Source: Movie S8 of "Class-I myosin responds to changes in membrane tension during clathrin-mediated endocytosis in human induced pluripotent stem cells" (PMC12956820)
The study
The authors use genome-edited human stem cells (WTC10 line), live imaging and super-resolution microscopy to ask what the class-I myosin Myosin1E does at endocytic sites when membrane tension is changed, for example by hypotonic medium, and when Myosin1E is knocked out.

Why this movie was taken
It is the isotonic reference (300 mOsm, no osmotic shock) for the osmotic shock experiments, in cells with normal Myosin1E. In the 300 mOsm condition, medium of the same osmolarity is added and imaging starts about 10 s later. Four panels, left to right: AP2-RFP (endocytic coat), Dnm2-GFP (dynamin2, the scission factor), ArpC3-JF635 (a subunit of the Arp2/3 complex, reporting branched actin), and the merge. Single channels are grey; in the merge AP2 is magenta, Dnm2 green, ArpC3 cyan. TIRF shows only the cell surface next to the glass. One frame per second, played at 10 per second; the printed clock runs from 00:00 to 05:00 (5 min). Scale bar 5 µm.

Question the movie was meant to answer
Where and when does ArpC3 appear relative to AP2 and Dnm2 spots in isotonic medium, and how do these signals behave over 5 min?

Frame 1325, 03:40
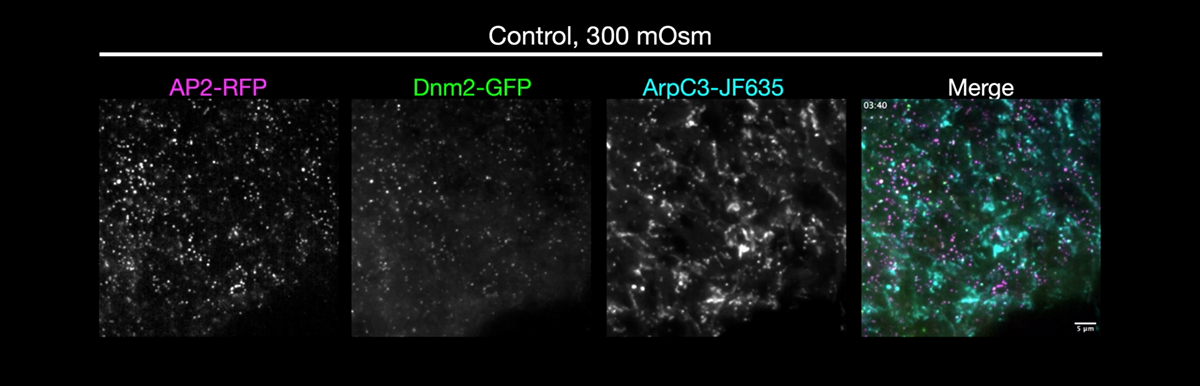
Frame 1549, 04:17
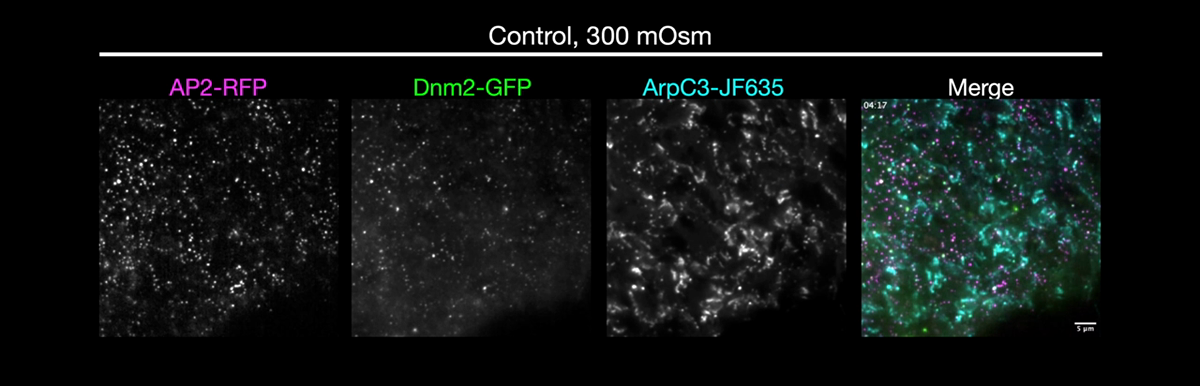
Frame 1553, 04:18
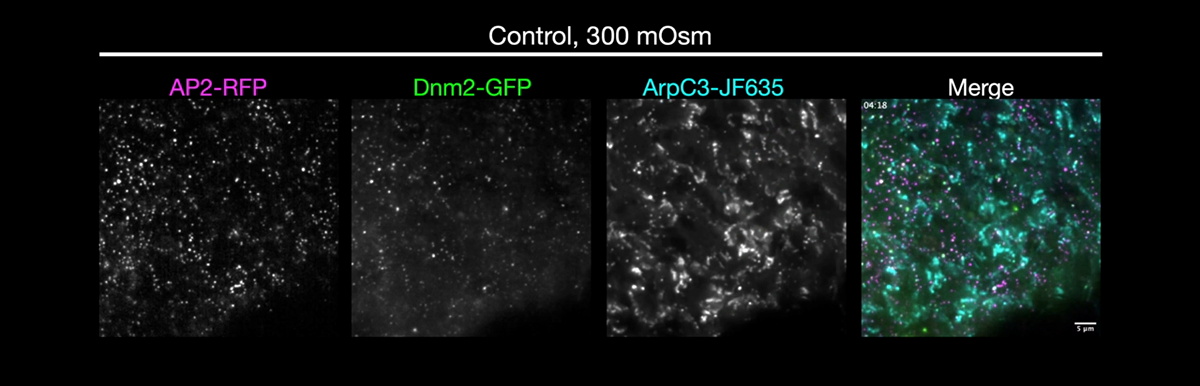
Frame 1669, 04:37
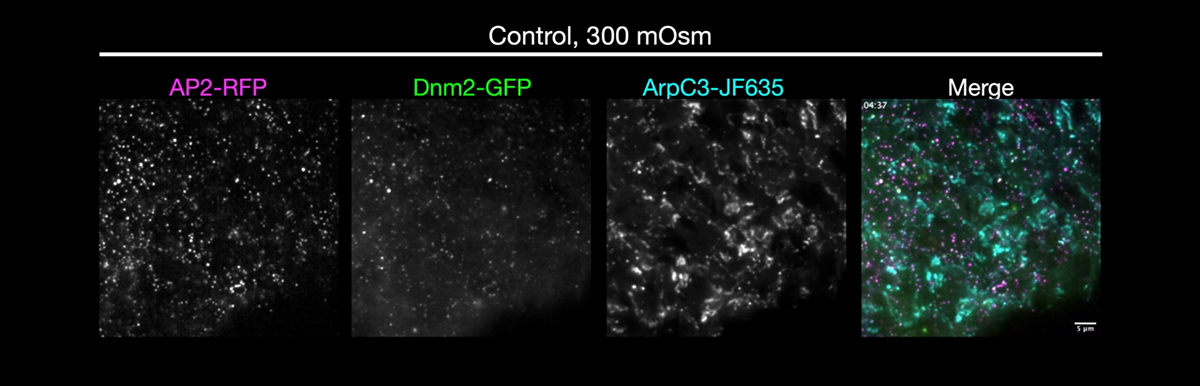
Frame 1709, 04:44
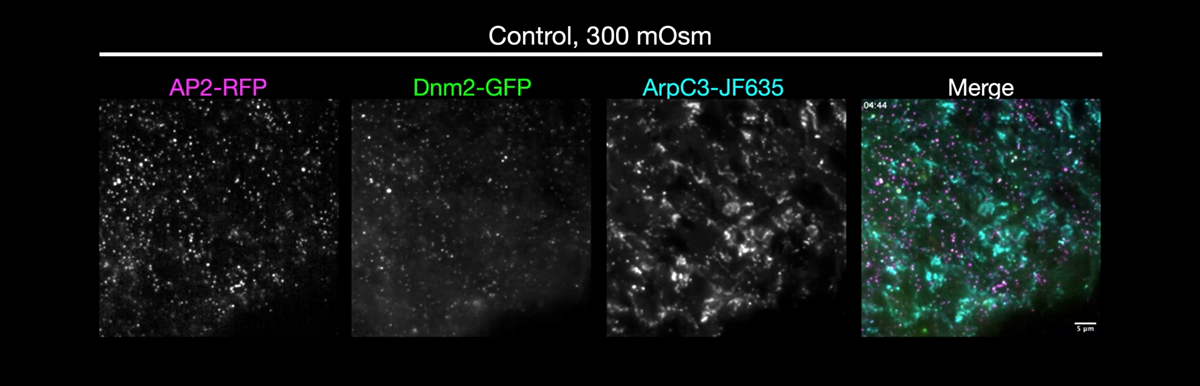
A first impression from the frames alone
Dnm2 structure without AP2 blurs in, sharpens, fades and returns in place. Seen: a broad Dnm2 signal appears by about 03:50, sharpens and brightens by 04:17, dims, brightens again until about 04:40 and is nearly gone by 04:44-04:50, with no AP2 partner. It sits beside a branched-actin patch that is hollowing into a ring at the same time. Known: dynamin2 at clathrin pits normally appears as a growing point on an existing coat, while dynamin also acts on endosomes, Golgi carriers and clathrin-independent uptake. Inference: an internal dynamin-bearing organelle may dock or hover at the membrane and leave again, or this may be clathrin-independent uptake tied to the neighbouring actin structure.

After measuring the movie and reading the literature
Wide dynamin patch blurs in, sharpens, fades
In one movie of resting human stem cells, one dynamin-2 patch wider than a normal endocytic spot blurred in, sharpened, dimmed, partly recovered and faded over about a minute with little endocytic-coat signal; an internal compartment nearing the glass is a plausible but untested cause.

What could not be tested comes first. The movie has no organelle marker and no second depth, so neither axial motion nor organelle identity is shown, and a test for recurrence came out negative.

Dynamin-2 usually appears in these cells as small points on AP2 coats. Here one event (n = 1) is different, and it is real. A faint wide patch rises from about 223 s, peaks at about 258 s, dims, partly recovers at about 279 s and is faint by 291 s. It is wider than ordinary dynamin spots (sigma 1.7-3.6 against a median of 1.01 px) and brighter than all 400 random positions. AP2 there is average for the field. Without any fit, the surrounding ring reaches half-maximum 12 s before the core, so blur does precede sharpening. The second peak is clear in the fits but almost flat in the smoothed core signal.

Three points correct the first reader. A weak AP2 spot with dynamin sat at this place at 195-215 s and faded as the patch rose, and other AP2 spots remain 1 um away. The actin fan is 6.4 um away and finishes hollowing before the dynamin peak; a correlation of -0.56 remains, but the fan does not follow the later dynamin changes. And the patch may contain a near-diffraction core on a halo.

Brightness and width are anticorrelated (r = -0.85), more than in 95% of constant-width simulations, but the size of the width change lies inside that null. Total signal rises about fourfold. An approaching compartment would give a rising signal under TIRF, but so would dynamin gathering at the surface. I put the compartment at 45% and surface gathering at 30%.

Recurrence is suggestive only. One detector found seven narrowing, brightening AP2-poor tracks among 420 (this event, two more here, one in S2, three in the Myo1E-/- 75 mOsm file, none in two others), against one of 206 in the channel-swapped control: p = 0.28. The looser count, 14 against 7, shows no excess (p = 1.0). I make no general claim from it.

Fig. 5A is a still of this movie and shows a dynamin spot at the matching position without comment. The text passages read do not discuss it, and the analysis uses AP2 as its fiducial. Dynamin2 without clathrin (PMC2409078) and at recycling endosomes (PMC5891424) is in print. What remains is one unusual patch of a known kind. TIRF/widefield alternation with endosome markers would decide.

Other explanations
1) Surface gathering of dynamin, or a cluster of unresolved dynamin spots, on or near a fading AP2 site: for, the AP2 spot fades as the patch rises, core-plus-halo fit, rising total; against, ring leads core. About 0.3. 2) Clathrin-independent uptake: for, low AP2; against, about a minute long, broad onset, no clear ArpC3 burst (74th percentile of random positions); no cargo or endophilin marker. About 0.13. 3) Coupling to the actin fan: against, 6.4 um distance, fan hollowing ends before the Dnm2 peak and ignores the later changes; for, amplitude and centre/rim ratio correlate at -0.56 overall and -0.47 after 222 s, which two one-way trends could produce. Enrichment near ring-like ArpC3 was not tested. About 0.04. 4) Focus drift, bleed-through or compression: against, steady neighbours, field sharpness roughly constant, no matching AP2 or ArpC3 signal. About 0.06. 5) Membrane undulation: about 0.02.

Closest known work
Nearest opened: PMC2409078 (passages): TIRF in PC12 cells, 82% dynamin2-clathrin colocalisation, so some dynamin2 lacks clathrin, and a calculation that moving toward the coverslip raises dynamin signal. Left as new: one broad dynamin2 patch that sharpens and fades in place in an endogenously tagged stem cell; its nature is not shown. PMC5891424 (passages): SNX18-Dynamin-2 puncta partly overlap recycling-endosome markers; differs: no approach to the surface in the passages read. PMC8371123 (passages): overexpressed Dnm2-GFP puncta, some submicron rings, at membrane reserve compartments; differs: calcium-triggered loss. PMC5943408 and PMC7319585 seen only as search results.

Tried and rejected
Actin-fan link: not supported. Global focus drift: not supported. Single diffraction-limited pit: disfavoured, but a narrow core on a halo is possible. Recurrence as a statistical claim: dropped, Fisher p = 0.28 and 1.0. Two long sm10 objects (x 82 y 85; x 211 y 82) did not pass the stricter AP2 test of a check, so I no longer count them as AP2-poor. Strong reliance on the width change: dropped, within the constant-width null. First survey returned no output.

